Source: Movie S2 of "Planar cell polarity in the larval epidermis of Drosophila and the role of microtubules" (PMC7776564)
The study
The authors map planar cell polarity (the shared orientation of cells within the plane of a sheet) in the ventral abdominal epidermis of Drosophila larvae, and test the proposal that oriented microtubules set its direction.

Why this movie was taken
It is the representative film of a posterior-compartment cell (row -1, left hemisegment) used for tracking microtubule growth; a companion film shows an anterior-compartment cell. The live, early-second-stage larva is otherwise wild type, with heat-shock-induced clonal expression of EB1::EGFP (green), which marks the tips of growing microtubules as moving spots called comets. Left panel: the film. Right panel: the same film with manual tracing of comets over the whole cell surface, in numbered colours. One apical confocal plane (0.773 µm), imaged through the cuticle, 5.16 s between frames, about 4 min. Anterior is left, medial is up; the polarity axis is anteroposterior (horizontal). Scale bar 5 µm.

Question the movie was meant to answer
In which directions do microtubules grow in this cell, and how do those directions relate to the anteroposterior axis?

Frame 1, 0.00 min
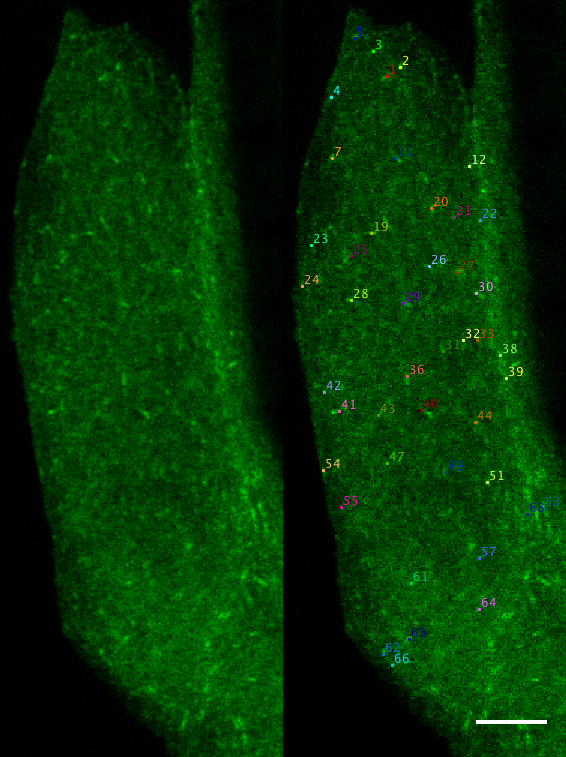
A single epidermal cell of the posterior compartment is growing microtubules beneath its apical surface. Its plasma membrane carries planar polarity proteins that, in this sheet, orient cells along the anteroposterior axis. One proposal is that microtubules aligned with that axis, with more plus ends pointing one way, carry polarity components to one side of the cell. Testing it requires each filament's direction of growth. EB1::EGFP supplies this: EB1 binds the newly added tubulin at a growing plus end and falls off as the lattice matures, so each comet marks a polymerising tip and disappears when growth stops or the tip leaves the focal plane.

The clone labels a cell elongated mediolaterally, sharply outlined against non-expressing neighbours anteriorly. The brighter band along its posterior side may be an adjacent expressing cell or overlapping cytoplasm. Short EB1 streaks lie over a diffuse haze, probably unbound EB1, and the numbered tips are scattered from medial to lateral ends and from anterior to posterior. Growth is therefore under way across the whole apical surface, with no single obvious focus, as expected of a non-centrosomal array. The streaks point various ways, but one frame cannot reveal their headings; displacement over the coming frames will.

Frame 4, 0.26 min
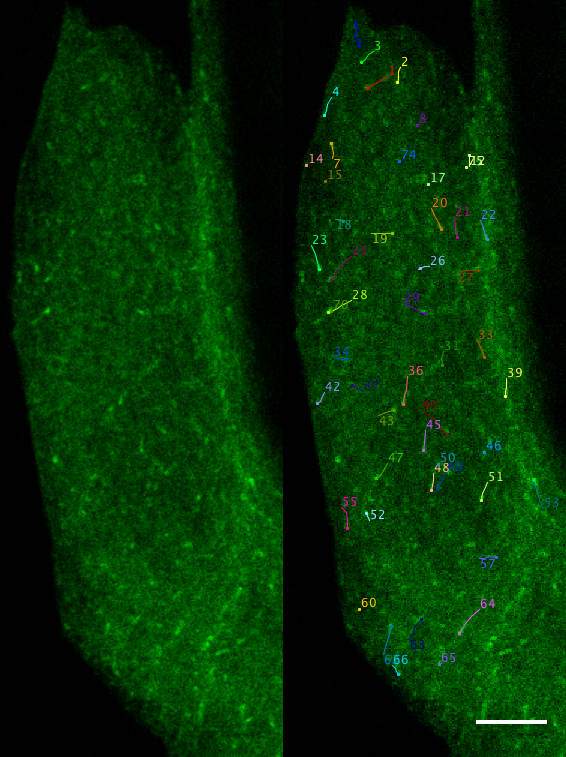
The microtubules now reveal their headings: over about 15 s, most traced plus ends grow along the cell's long mediolateral axis, across the anteroposterior polarity axis, and more of them run laterally than medially. Tips 36, 39, 45 and 51 head laterally, while 5, 7 and 62 head medially. A minority grow closer to the polarity axis, but in both directions: 19, 27 and 57 go posteriorly, while 26 goes anteriorly and 28 obliquely so. Neighbouring tips diverge, so polarity is locally mixed. This early sample shows no obvious one-way anteroposterior track, though a small bias would need many more comets to detect.

Longer tracks cover roughly 1.5–2 µm, about 0.1 µm/s, consistent with tubulin addition at polymerising ends. Turnover is already visible: 41 and 54 vanish near the anterior edge, and 32 and 44 disappear within the cell, probably by pausing, catastrophe or leaving the thin focal plane. Meanwhile 45, 48 and 60 appear, either newly nucleated, rescued or entering focus.

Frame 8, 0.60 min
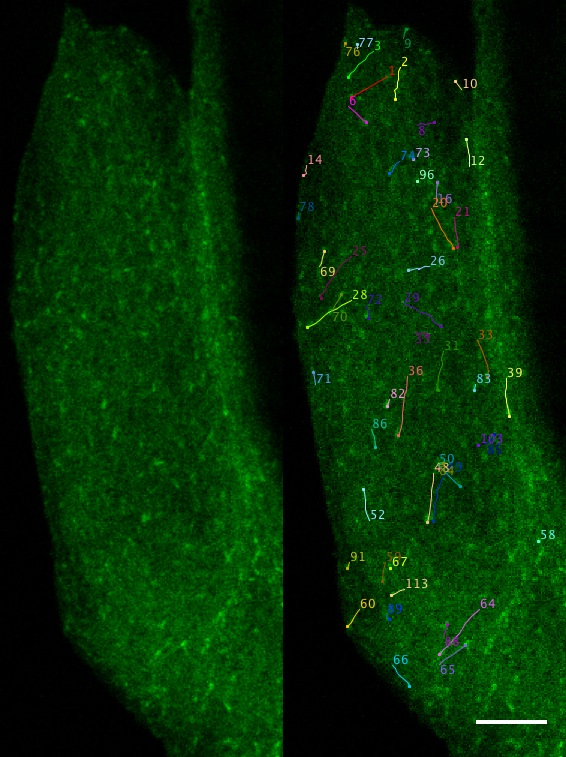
Over these 20 s the microtubule array replaces roughly half its traced growing tips without changing its overall layout: growth remains mainly mediolateral and mixed in polarity. Tips 36, 48 and 49 persist laterally, adding about 2 µm each at roughly 0.1 µm/s, while 52, 12 and 69 grow medially. Oblique or near-axial growth again goes both ways: 26, 28 and the short-lived 56 head anteriorly, 40 and 43 posteriorly before ending. Any anteroposterior bias is therefore still not evident by eye.

Neighbouring microtubules can be parallel or antiparallel. Comets 48 and 49 advance side by side, whereas 47 and 52 approach from opposite directions on paths about 0.5 µm apart; 47 disappears as they draw level while 52 continues. The offset makes a direct tip-to-tip collision unlikely; 47 may have undergone catastrophe for another reason or left focus. Tips 48, 49, 50 and 84 first appear close together, perhaps at a local nucleation site or along a bundle. New tips elsewhere, including 82, 86 and 91, still favour dispersed growth over a single organising centre.

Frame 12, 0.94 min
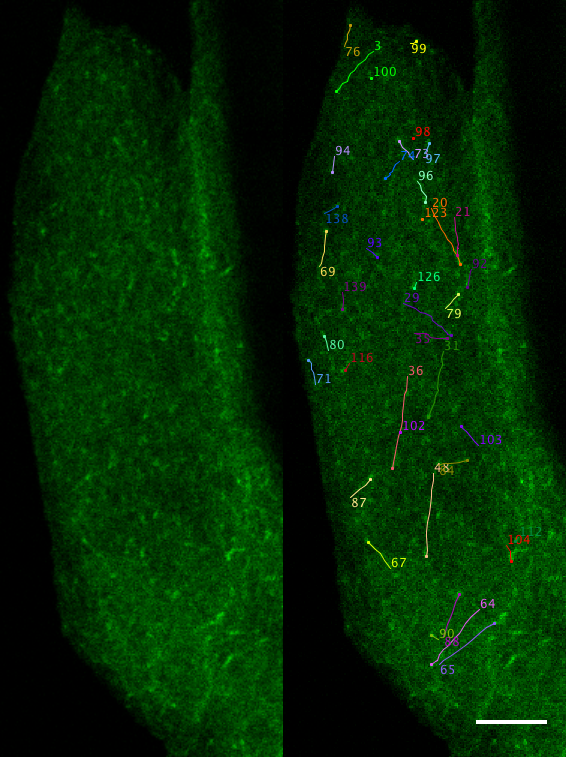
The array keeps its mixed, mainly mediolateral layout, but individual microtubules differ widely in how long they grow. Tips 36 and 48 each add another 2.4 µm or so laterally at about 0.12 µm/s; 36 has now covered about 6.5 µm, roughly half the distance between the cell's anterior and posterior sides, but directed across the polarity axis, along the cell's far longer mediolateral dimension. Tip 49, advancing beside 48, is lost midway while 48 continues, so that patch of cytoplasm does not itself stop growth.

Near-axial and oblique growth still goes both ways: 84 and 65 gain posterior ground, while 3, 67 and 103 gain anterior ground. Tip 28 reaches the anterior margin and disappears, perhaps by catastrophe at the cortex or by turning out of focus, but 39, 33 and 52 also end without such a clear edge encounter.

Tip 102 appears on the path already taken by 36, possibly a second microtubule in the same bundle or a rescued one; its heading is not yet known.

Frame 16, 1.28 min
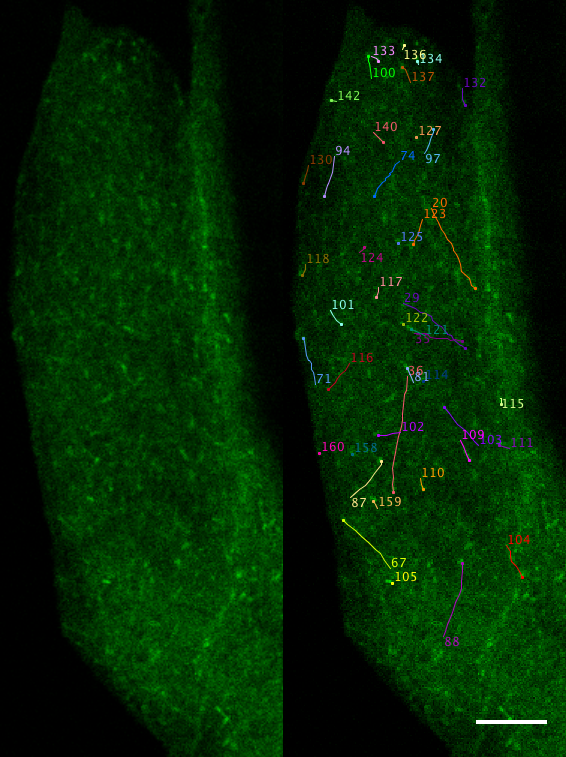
The array stays mainly mediolateral and mixed in polarity while individual filaments turn over. Tip 36 slows to about 0.08 µm/s, its lateral run now about 8 µm. Tip 48 adds about 2 µm laterally and is then lost, as is 31; 71, 97 and 88 grow medially.

Tip 102 now shows its heading: anteriorly, almost at right angles to 36's path. That weakens my suggestion of a shared bundle or rescue; it is more likely a crossing microtubule, or perhaps one nucleated there. Tip 81 appears near the traced start of 36 and grows medially, opposite to it.

Oblique and axial growth remains two-way: 67, 103, 116 and 102 gain anterior ground, while 20, 29, 87 and 35 gain posterior ground. Tip 35 moves almost straight along the polarity axis at about 0.05 µm/s, half the rate of its faster neighbours.

Tip 71 keeps growing medially along the anterior margin, and 130 laterally, so proximity to this edge does not by itself stop growth; it may guide filaments along it.

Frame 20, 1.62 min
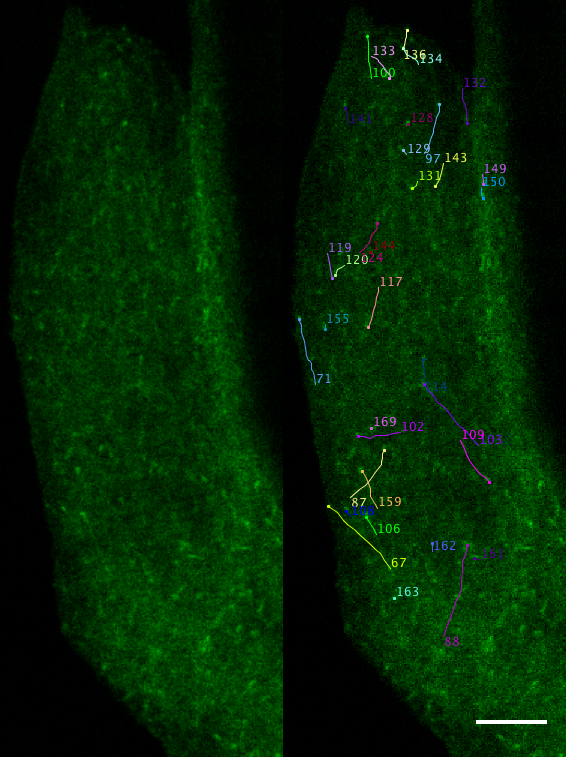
The array keeps its mixed, mainly mediolateral layout although more than half of the traced tips (27 of 43) are lost within 20 s and 17 new ones appear. Tip 36 ends in mid-cell after roughly 9 µm, and 20 is lost near the posterior margin. Tips 71, 97, 100 and 88 grow medially; 117, 119 and 143 laterally. The two directions are now nearly balanced, with about 15 tips growing medially and 11 laterally. Among tips first traced in the opening 40 s, lateral growth outnumbered medial by about two to one, so that excess has faded; a shifting sample of filaments would explain it, but a real change cannot be excluded.

Oblique growth also remains two-way: 103 and 109 start close together and head opposite ways, anteromedially and posterolaterally, each adding about 2 µm. Tips 67 and 102 gain anterior ground more slowly, about 0.07 µm/s, with 67 now at the anterior margin.

Tip 159 crosses the path of 87 and keeps growing, so meeting another filament's path need not cause catastrophe, though the two could lie at slightly different depths. Newly visible tips 119 and 120 have converged, possibly to bundle; their outcome is not yet visible.

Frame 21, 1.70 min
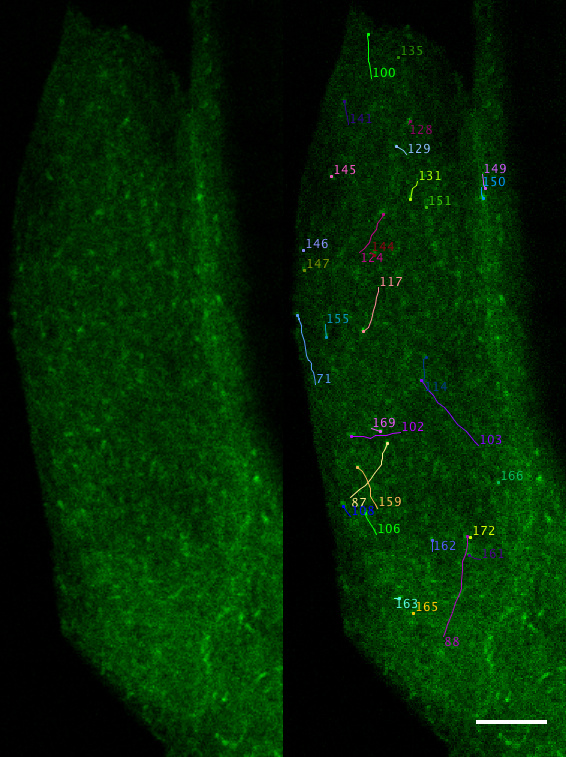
In a single 5 s step, the cell replaces nearly a third of its traced microtubule tips (ten lost, eight new), leaving the mixed, mainly mediolateral layout intact. Tip 67 disappears just after reaching the anterior margin, as 28 did, which fits catastrophe at the cortex, though leaving focus is equally possible. Tip 71 keeps creeping medially along that same edge, so the angle of approach may matter. Tips 119 and 120 are both lost right after converging, so whether they bundled stays unresolved.

Axial growth is still two-way even between neighbours: 102 gains about 0.4 µm anteriorly while 169, newly traced beside it, moves about 0.6 µm posteriorly. Elsewhere 129 goes anteriorly and 163 posteriorly. Among the rest, 88 and 124 grow medially and 131 and 155 laterally, at roughly 0.1–0.15 µm/s. Tip 100 barely advances near the medial end, perhaps pausing. Tip 172 appears beside 88's tip, heading unknown.

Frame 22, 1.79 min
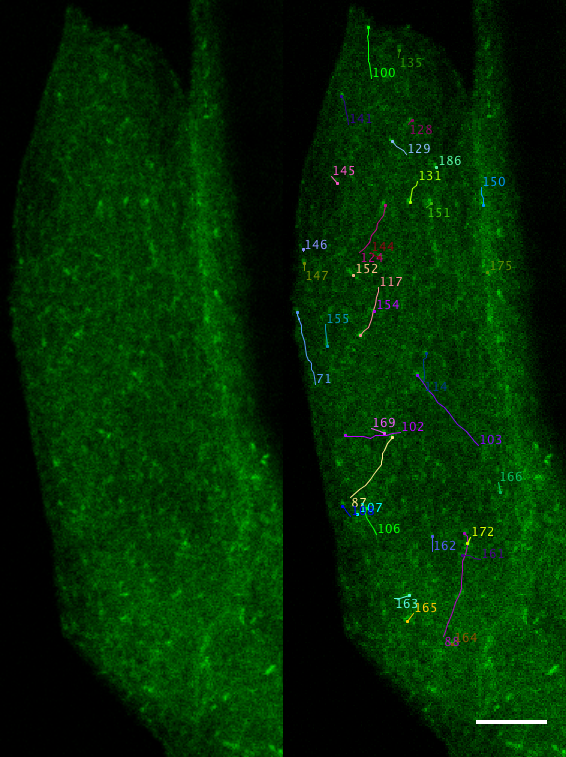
Loss slows sharply over this step: I can identify only two lost tips, 149 and 159, against ten in the last, while six appear. This may be chance variation between steps, but the signal also brightens across the medial half of the cell here, an imaging change that could make faint tips easier to follow, so it is not evidence of stabilisation. The mixed, mainly mediolateral layout holds.

Tip 172 now shows its heading: it grows about 0.5 µm laterally while 88 beside it creeps medially, so these two microtubules are antiparallel. Tip 100 gains about 0.5 µm toward the medial end, so its slow step was a brief pause rather than the start of catastrophe. Tips 131 and 71 add only 0.2 µm or so, while 155 and 124 add about 0.6 µm, so filaments within one cell do not share a common growth rate.

Growth along or oblique to the polarity axis still goes both ways: 102, 103, 129 and 165 gain anterior ground, while 163, 169, 145 and 87 gain posterior ground. Tip 154 appears on 117's path, heading unknown.

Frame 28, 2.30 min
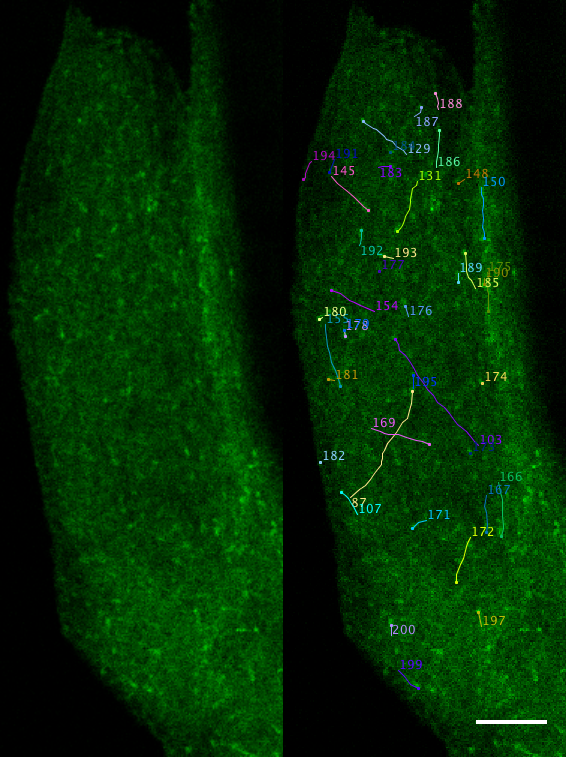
The array turns over about 60% of its traced tips in 31 s, yet keeps its mixed, mainly mediolateral layout, so the pattern does not depend on individual long-lived filaments. Tips 131, 150, 155, 166 and 172 grow laterally and 186 medially. Tip 87 adds about 3.6 µm and bends from posteromedial to nearly medial, toward the cell's long axis.

Tip 154 now shows its heading: it grows about 3.4 µm obliquely anteriorly, away from 117's path. Oblique growth stays two-way: 103, 129 and 107 also gain anterior ground, while 169 and 145 gain posterior ground, each at roughly 0.06–0.11 µm/s. Tip 169 crosses 87's track and both continue, again showing that crossing need not end growth.

Tips 100 and 71 are lost at the medial end and anterior margin, but 102 and 117 end inside the cell, so termination does not require the cortex. New tip 194 grows laterally beside the anterior margin, opposite to 71's earlier heading; any guidance along this edge is not one-way.

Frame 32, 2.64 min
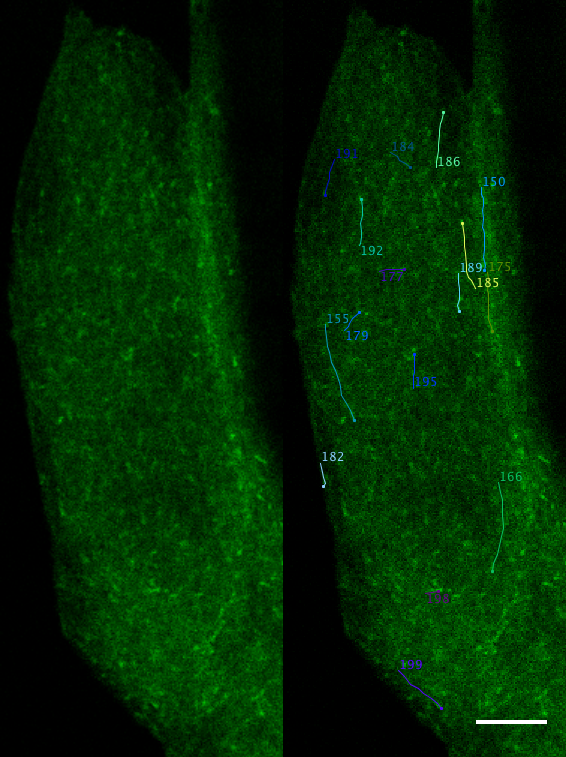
The microtubule array probably keeps growing much as before, even though traced tips fall from about 40 to 16. EB1 comets remain plentiful in the untraced film, and only 198 is newly numbered, so tracing seems to be winding down at 200 comets; the fall is not evidence of a drop in nucleation.

The remaining filaments still grow mainly mediolaterally, in both directions. Tips 150, 155, 166 and 189 add 2–2.6 µm laterally; 185 and 192 add just over 2 µm medially, at roughly 0.1–0.13 µm/s. Beside each other, 185 and 189 are antiparallel.

Tip 181 grows anteriorly to the margin and is lost there, as 28 and 67 were, whereas 182 continues laterally along it; 180 heads obliquely toward the margin but is lost nearly 1 µm short of it. In embryonic Drosophila epidermis, comets meeting the cell border steeply mostly undergo catastrophe, while shallow ones tend to follow it (PMC5093320). The contrast between 181 and 182 fits that, although 194, growing along the edge, is also lost, as is 169 inside the cell. The surviving near-axial tips, 177 and 198, grow posteriorly, but two are too few to suggest a bias.

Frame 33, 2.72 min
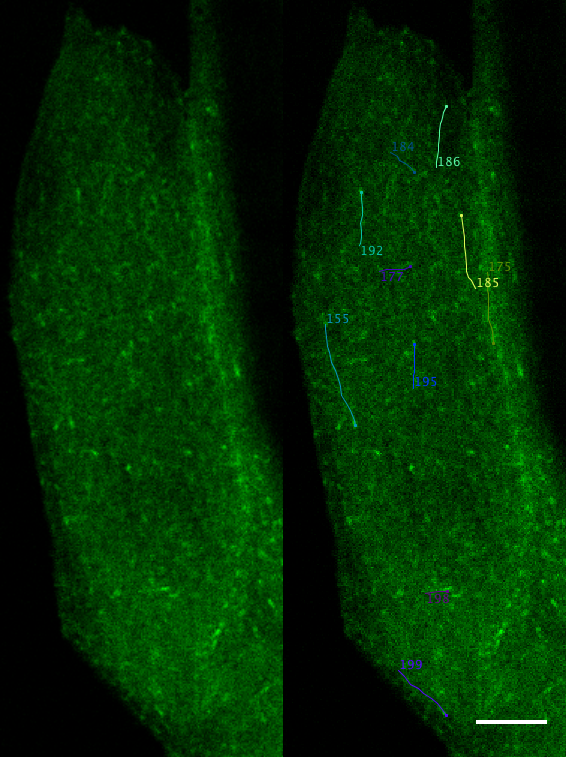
The cell keeps polymerising microtubules, and the few filaments still followed hold the mainly mediolateral, mixed-polarity layout. Six of 16 traced tips end and none is newly numbered, but untraced EB1 comets remain plentiful, so this still reflects tracing winding down.

Tips 185, 186, 192 and 195 grow medially, while 155 and 175 grow laterally. Rates span about 0.08 µm/s for 155 to 0.15 µm/s or so for 175 and 195, similar in the two directions.

Tip 182 is lost after a short run along the anterior margin, its last step bending into the edge, so my approach-angle idea gains little: tips running along the edge end there too. Tip 166 ends inside the cell and 150 along the bright posterior band, each after roughly 6 µm. Both 150 and 175 have run laterally along that band, so filaments can follow the posterior side as well as the anterior one.

Near-axial tips 177 and 198 continue posteriorly, and 184 and 199 posterolaterally, with 199 roughly following the oblique anterolateral margin. No traced tip now clearly heads anteriorly, but ten survivors cannot establish a bias after the two-way growth seen earlier.

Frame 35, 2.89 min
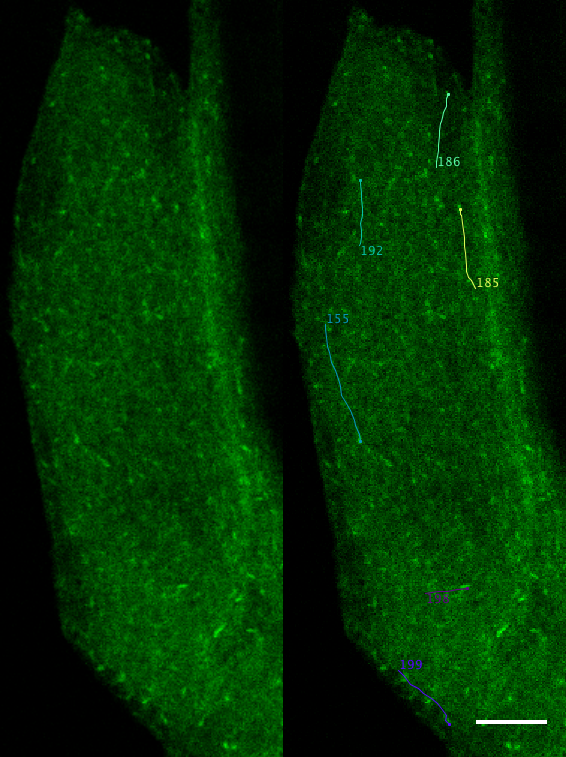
The surviving microtubules show that growth rate varies within a single filament as well as between filaments. Tip 185 almost stalls for one 5 s step, then adds nearly 0.4 µm medially, so it paused without undergoing catastrophe, as 100 did. Tip 155, slow in the last interval, recovers to about 0.12 µm/s; its lateral run is now nearly 9 µm, close to 36's. Tips 186 and 192 grow medially at 0.08–0.09 µm/s, slightly less in the second step.

Tip 175 is lost first. Tips 177, 184 and 195 each advance once more before ending inside the cell, without visible slowing beforehand, which fits abrupt catastrophe or departure from focus. Tip 199 bends from posterolateral to nearly lateral, another filament turning closer to the long axis, as 87 did.

Only 198 still grows near the polarity axis, about 1.4 µm posteriorly at 0.14 µm/s. Untraced comets persist throughout the cell, so six survivors say nothing new about bias.

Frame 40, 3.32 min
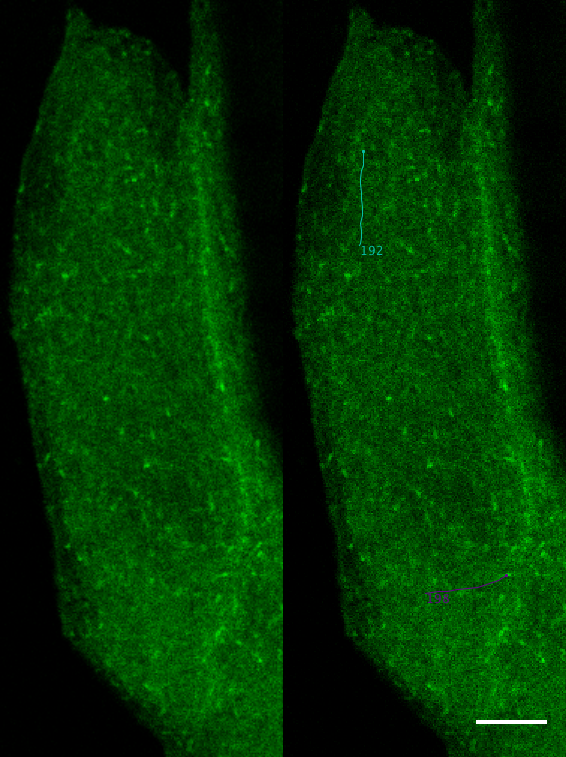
The cell's apical microtubules keep growing while the last individually followed filaments end one by one. Untraced EB1 comets stay plentiful throughout, so the drop from six traced tips to two is still tracing winding down, not a loss of growth. The whole cell brightens by about 15% at 3.32 min in one step, comets and haze together, which is an imaging change and not a rise in EB1.

Tip 155 advances once more, about 0.6 µm laterally, and vanishes in mid-cell; 185 adds about 0.5 µm medially and vanishes some 2 µm inside the posterior band. Neither slows first. Tip 186 creeps medially at about 0.06 µm/s toward the posteromedial margin before it is lost. Tip 199 swings back to posterolateral, roughly parallel to the oblique margin, so its lateral bend was brief and it is weak support for turning toward the long axis; it is lost close to the edge of view.

Tip 192 adds 2 µm medially at 0.08 µm/s. Tip 198 adds nearly 3 µm posteriorly at about 0.11 µm/s, curving slightly medially. Near-axial growth can therefore be sustained for about 6 µm, but one such filament does not establish a posterior bias.

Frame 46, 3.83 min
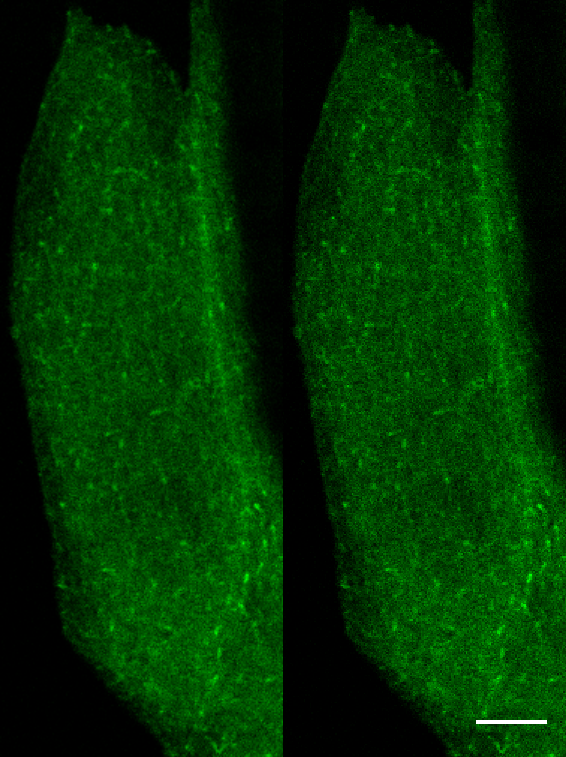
The cell's microtubules keep polymerising after the last two followed filaments end. Tip 192 is lost first, inside the medial part of the cell. Tip 198 advances two more steps posteriorly at about 0.11 µm/s, taking its run to nearly 7 µm, then disappears without slowing on reaching the brighter posterior band. If that band marks the cell's posterior edge, catastrophe at the cortex is plausible, although leaving the focal plane would look the same.

EB1 comets remain scattered over the whole surface with no numbered tips left, confirming that tracing, not growth, has run out. Some longer streaks now lie near the anteroposterior axis, including a curved one near the medial end, but their headings are untraced. Comets look brighter posterolaterally, perhaps from a slight focus change.

Over the film, growth in this cell was mainly mediolateral, with the axial minority going both ways. That gives no obvious support to one-way microtubule tracks setting polarity, but detecting a weak bias would require counting comets over many cells.

